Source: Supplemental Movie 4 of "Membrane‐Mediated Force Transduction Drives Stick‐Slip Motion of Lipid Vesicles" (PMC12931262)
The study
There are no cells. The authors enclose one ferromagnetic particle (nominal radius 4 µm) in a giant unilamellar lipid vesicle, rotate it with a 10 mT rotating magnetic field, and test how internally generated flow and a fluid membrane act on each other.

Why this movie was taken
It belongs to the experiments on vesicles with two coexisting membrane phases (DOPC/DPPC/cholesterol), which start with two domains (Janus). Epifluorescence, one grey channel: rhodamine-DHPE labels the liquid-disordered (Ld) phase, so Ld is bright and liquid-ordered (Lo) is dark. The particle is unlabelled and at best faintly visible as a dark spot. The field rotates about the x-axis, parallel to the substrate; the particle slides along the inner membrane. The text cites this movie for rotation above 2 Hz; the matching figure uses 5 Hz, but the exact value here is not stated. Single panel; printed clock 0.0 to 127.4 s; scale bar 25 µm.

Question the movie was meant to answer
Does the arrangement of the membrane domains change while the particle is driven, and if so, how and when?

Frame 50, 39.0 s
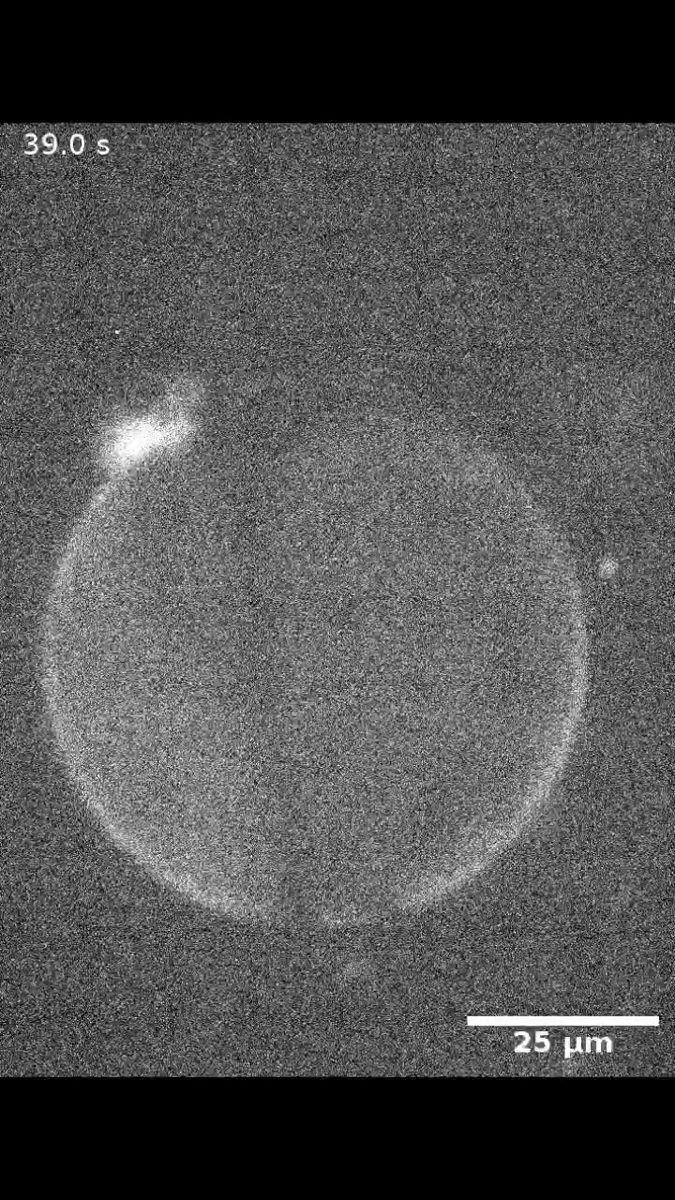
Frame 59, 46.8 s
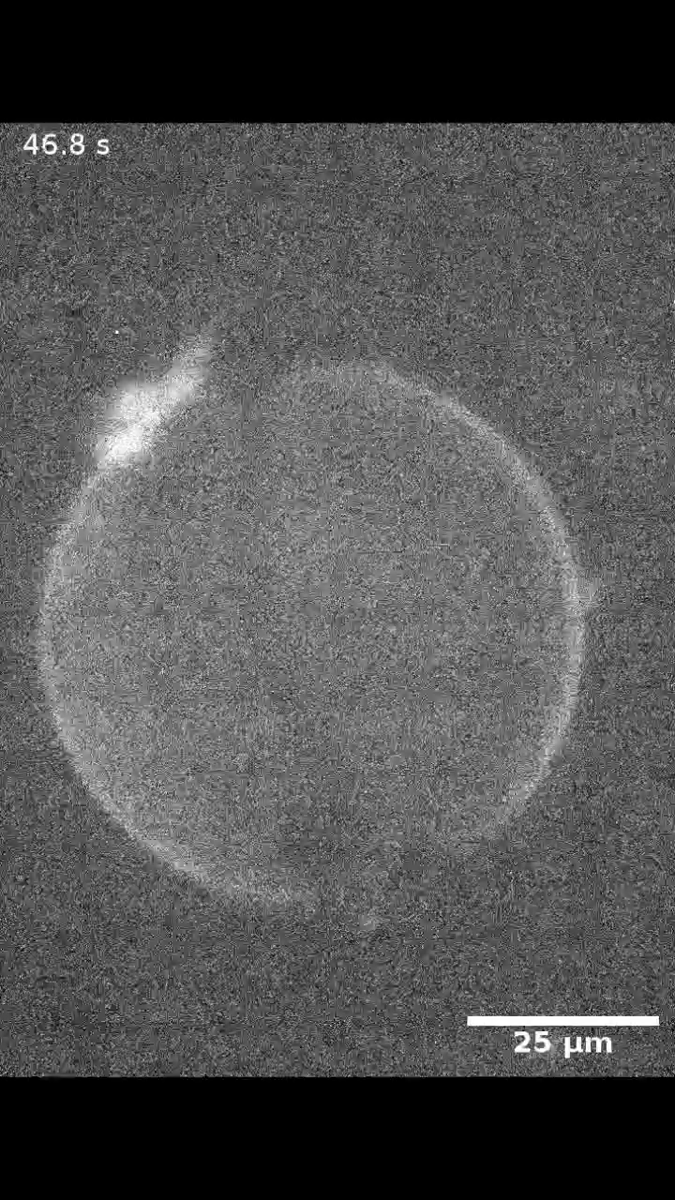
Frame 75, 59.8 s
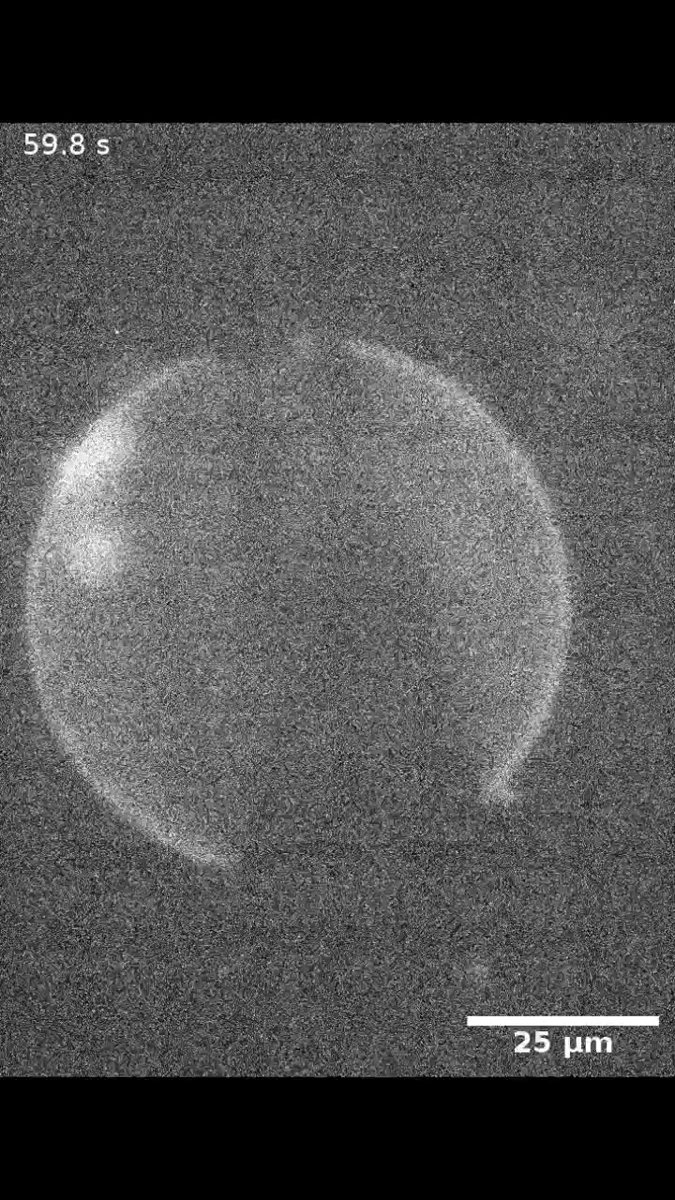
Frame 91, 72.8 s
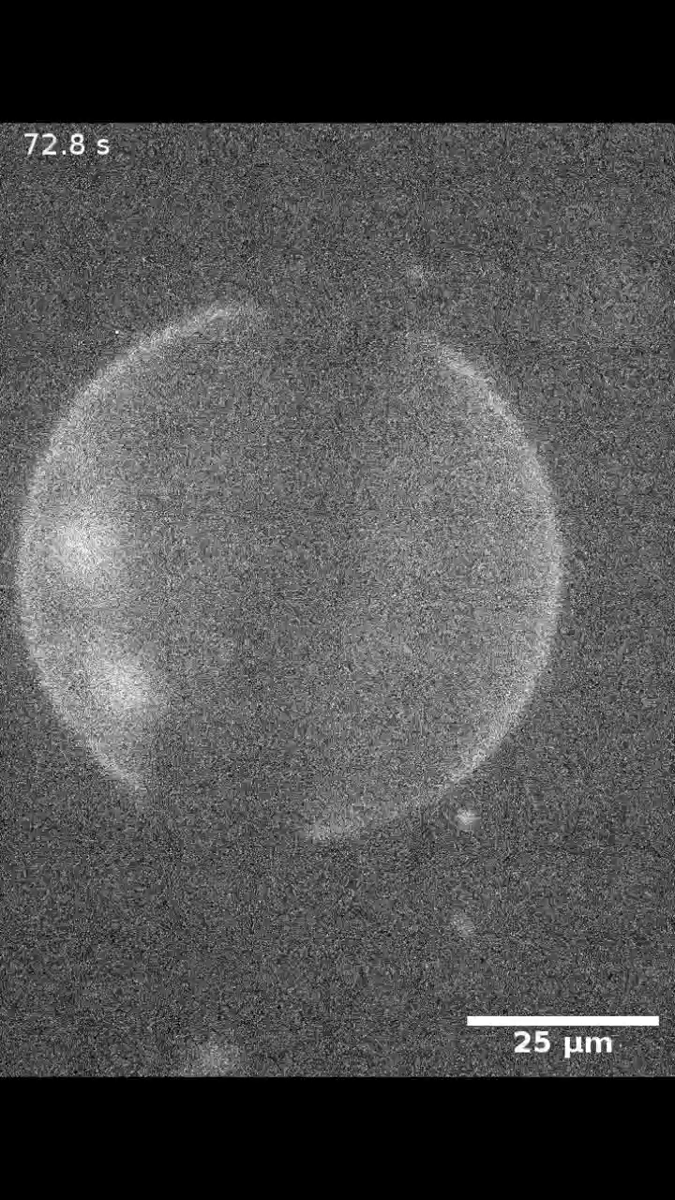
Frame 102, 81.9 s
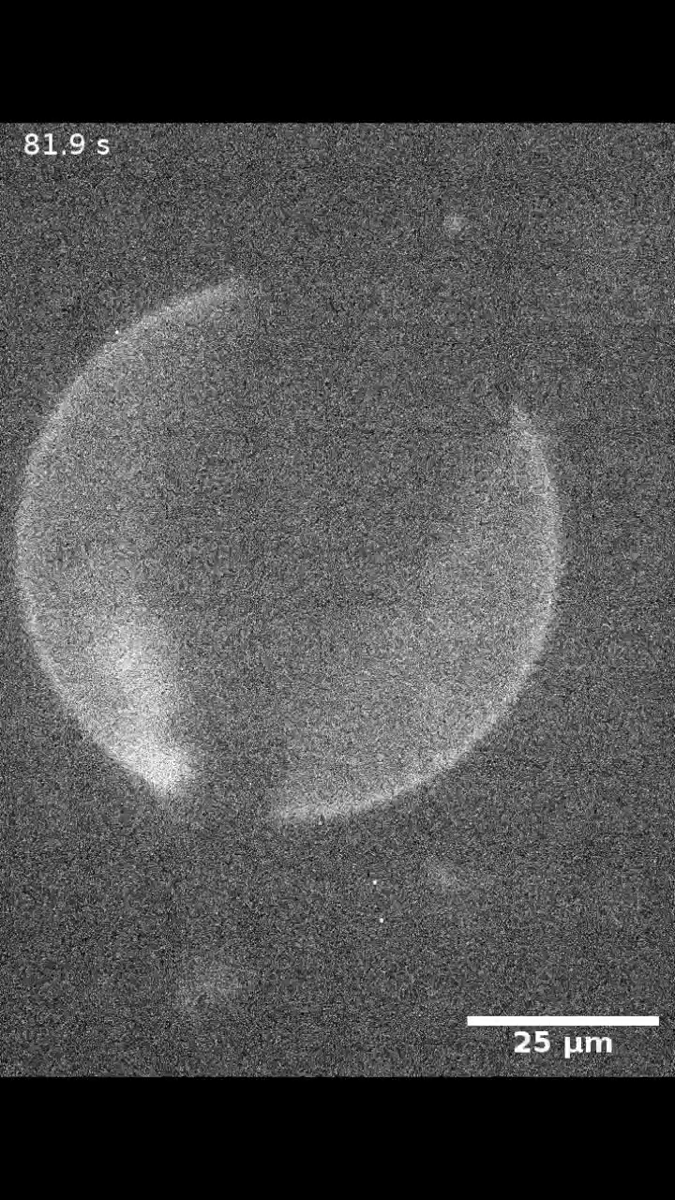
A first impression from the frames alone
Ld, rather than Lo, may have been cut in two: after about 35-50 s Ld is not clearly seen bridging the midline again. Seen: early on, Ld joins left and right flanks along the contour, over the top at 0 s and across the bottom at 13.0 s and 33.8-35.1 s. From 39 s the bridges are faint or interrupted, and from 53.3 s every sheet frame shows a Lo gap at both top and bottom, though some are very narrow (93.6, 105.3 s). Inference: if the belt turns about once per 57 s, more than one full turn passes the rim after 53 s, and a remaining broad Ld bridge should have shown itself. The Janus state could thus have become Ld cap, Lo ring, Ld cap. The notes looked for breakup only of Lo, yet rupture of the Ld connection is an equally real change of domain number. A closed ring could also persist, because a straight two-dimensional stripe gains no length by smooth thinning and lacks the capillary pinching of a three-dimensional thread (established geometry). Caveat: the far face is hidden, and a bridge lying obliquely or crossed between frames could be missed.

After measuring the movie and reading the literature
Driven particle cuts the bright domain in two
In one vesicle, the bright membrane patch ends up as two caps either side of a dark band while a magnetic particle is driven inside; this is the splitting the paper itself reports for this movie.

The tests that would settle this, a z-stack or bleaching one bright cap, cannot be run on a single-plane movie. One observation also speaks for caution: both rim crossings were already open together at 16-23 s, yet the bright liquid-disordered (Ld) domain later joined across the bottom. Simultaneous gaps alone therefore do not prove a cut.

What carries the claim is duration. I fitted the outline in all 101 distinct images and measured Ld signal round the rim. The measure finds Ld bridges where they exist: 0.73-0.87 of the median rim across the top at 1.6-8 s, 0.56-0.66 across the bottom at 32-37 s. The bottom bridge drops at 39 s, is ambiguous until 45 s and is gone at 47 s; one doubtful value remains at the top at 51 s. After 53 s, 59 of 59 distinct images have gaps at both crossings. The gap pattern repeats every 56-60 s, so the open stretch from 47 s covers about 1.4 turns. The contour carries two Ld arcs in 59 of 59 images, or 57 of 59 at a laxer threshold.

Other movies, one vesicle each: the 1 Hz control (Movie 3) has one Ld arc in 55 of 55 late images, though 9 of 55 give two at the laxer threshold because of a bright rim spot. That spot defeated my first arc count, and I chose the stricter minimum length after seeing it. Movie 5 (10 Hz) shows the mirror case, an Ld belt between two Lo caps, in 34 of its last 40 images. Movies 2 and 7 are bright field and cannot test the point.

So the observation is confirmed, and the reading of two Ld caps with an Lo belt is supported for this vesicle, at about 90%. Closure on the unseen face is inferred, and assumes that the belt membrane turns with the pattern. That the particle causes the cut through viscous stress beating line tension is the authors' account; I did not track the particle.

The finding is in the source paper. The text describes domain splitting in which Lo or Ld can be the split domain, Fig. 4B draws the Lo road cutting Ld, Fig. 5 right shows the end state, and this movie's caption reads 'Domains rupture in roller mode. Particle forms a Lo road'. Figs S3-S5 repeat the belt in other vesicles. Two related papers opened, on chemical control of domains and on simulated external flow, do not show this. All that is left is a rupture window of about 39-51 s in one vesicle.

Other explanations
1) A thin, faint or oblique Ld bridge persists and misses the rim (about 8%). For: the movie is a single epifluorescence plane, signal below about 0.2 is undetectable, and an early double gap (16-23 s) was followed by a bridge. Against: more than one turn with 59 of 59 images open. It assumes that the belt membrane turns with the pattern, which is not measured.
2) Bleaching or focus drift (<1%). Against: flat rim brightness, sharp neighbouring Ld ends.
3) Particle shadow (<1%). Against: gaps at top and bottom together, up to 50-60 deg wide.
4) Ld stays one domain and only Lo is reorganised (about 1%, apart from rival 1). Against: two arcs in 59 of 59.

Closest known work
PMC12931262 (source, opened): same movie, same claim, plus mechanism, frequency and a 70-vesicle diagram. Left as new: only a frame-by-frame rim measure and a rupture window for this vesicle.
PMC10214452 (opened at passages): Janus Lo/Ld vesicles are the relaxed state; DNA line-actants keep many domains or help domain fission. Same Lo/Ld system with more than two domains, but chemical and osmotic control, no flow.
PMC13706962 (opened at passages): simulated two-dimensional two-phase vesicle in Poiseuille flow. Flow and domains are shared, but the flow is external and the reported domains merge rather than split.
PMC11811682 (abstract opening only): domains positioned by confinement in channels; no internal drive mentioned.
The source's refs 18 and 19 on domains in external flow were not opened.

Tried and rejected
My earlier draft said that the bottom gap 'healed' and that the cut was made more than once; withdrawn, because a rotating unfinished tongue gives the same rim record. A first null band was contaminated by the black border and scale bar and was replaced. Automatic outlines of Movies 3 and 5 failed and were replaced by circle fits. The arc count with an 8 deg minimum failed the Movie 3 control and was replaced by 25 deg, chosen after seeing the 12-24 deg spot. Arc number alone cannot tell two Ld caps from an Ld belt (Movie 5 also gives 2 or 3), so position was used. The face-strip kymograph is weak evidence. A small bright patch in the gap (frames 70-72 bottom, 75-77 top) is unresolved.

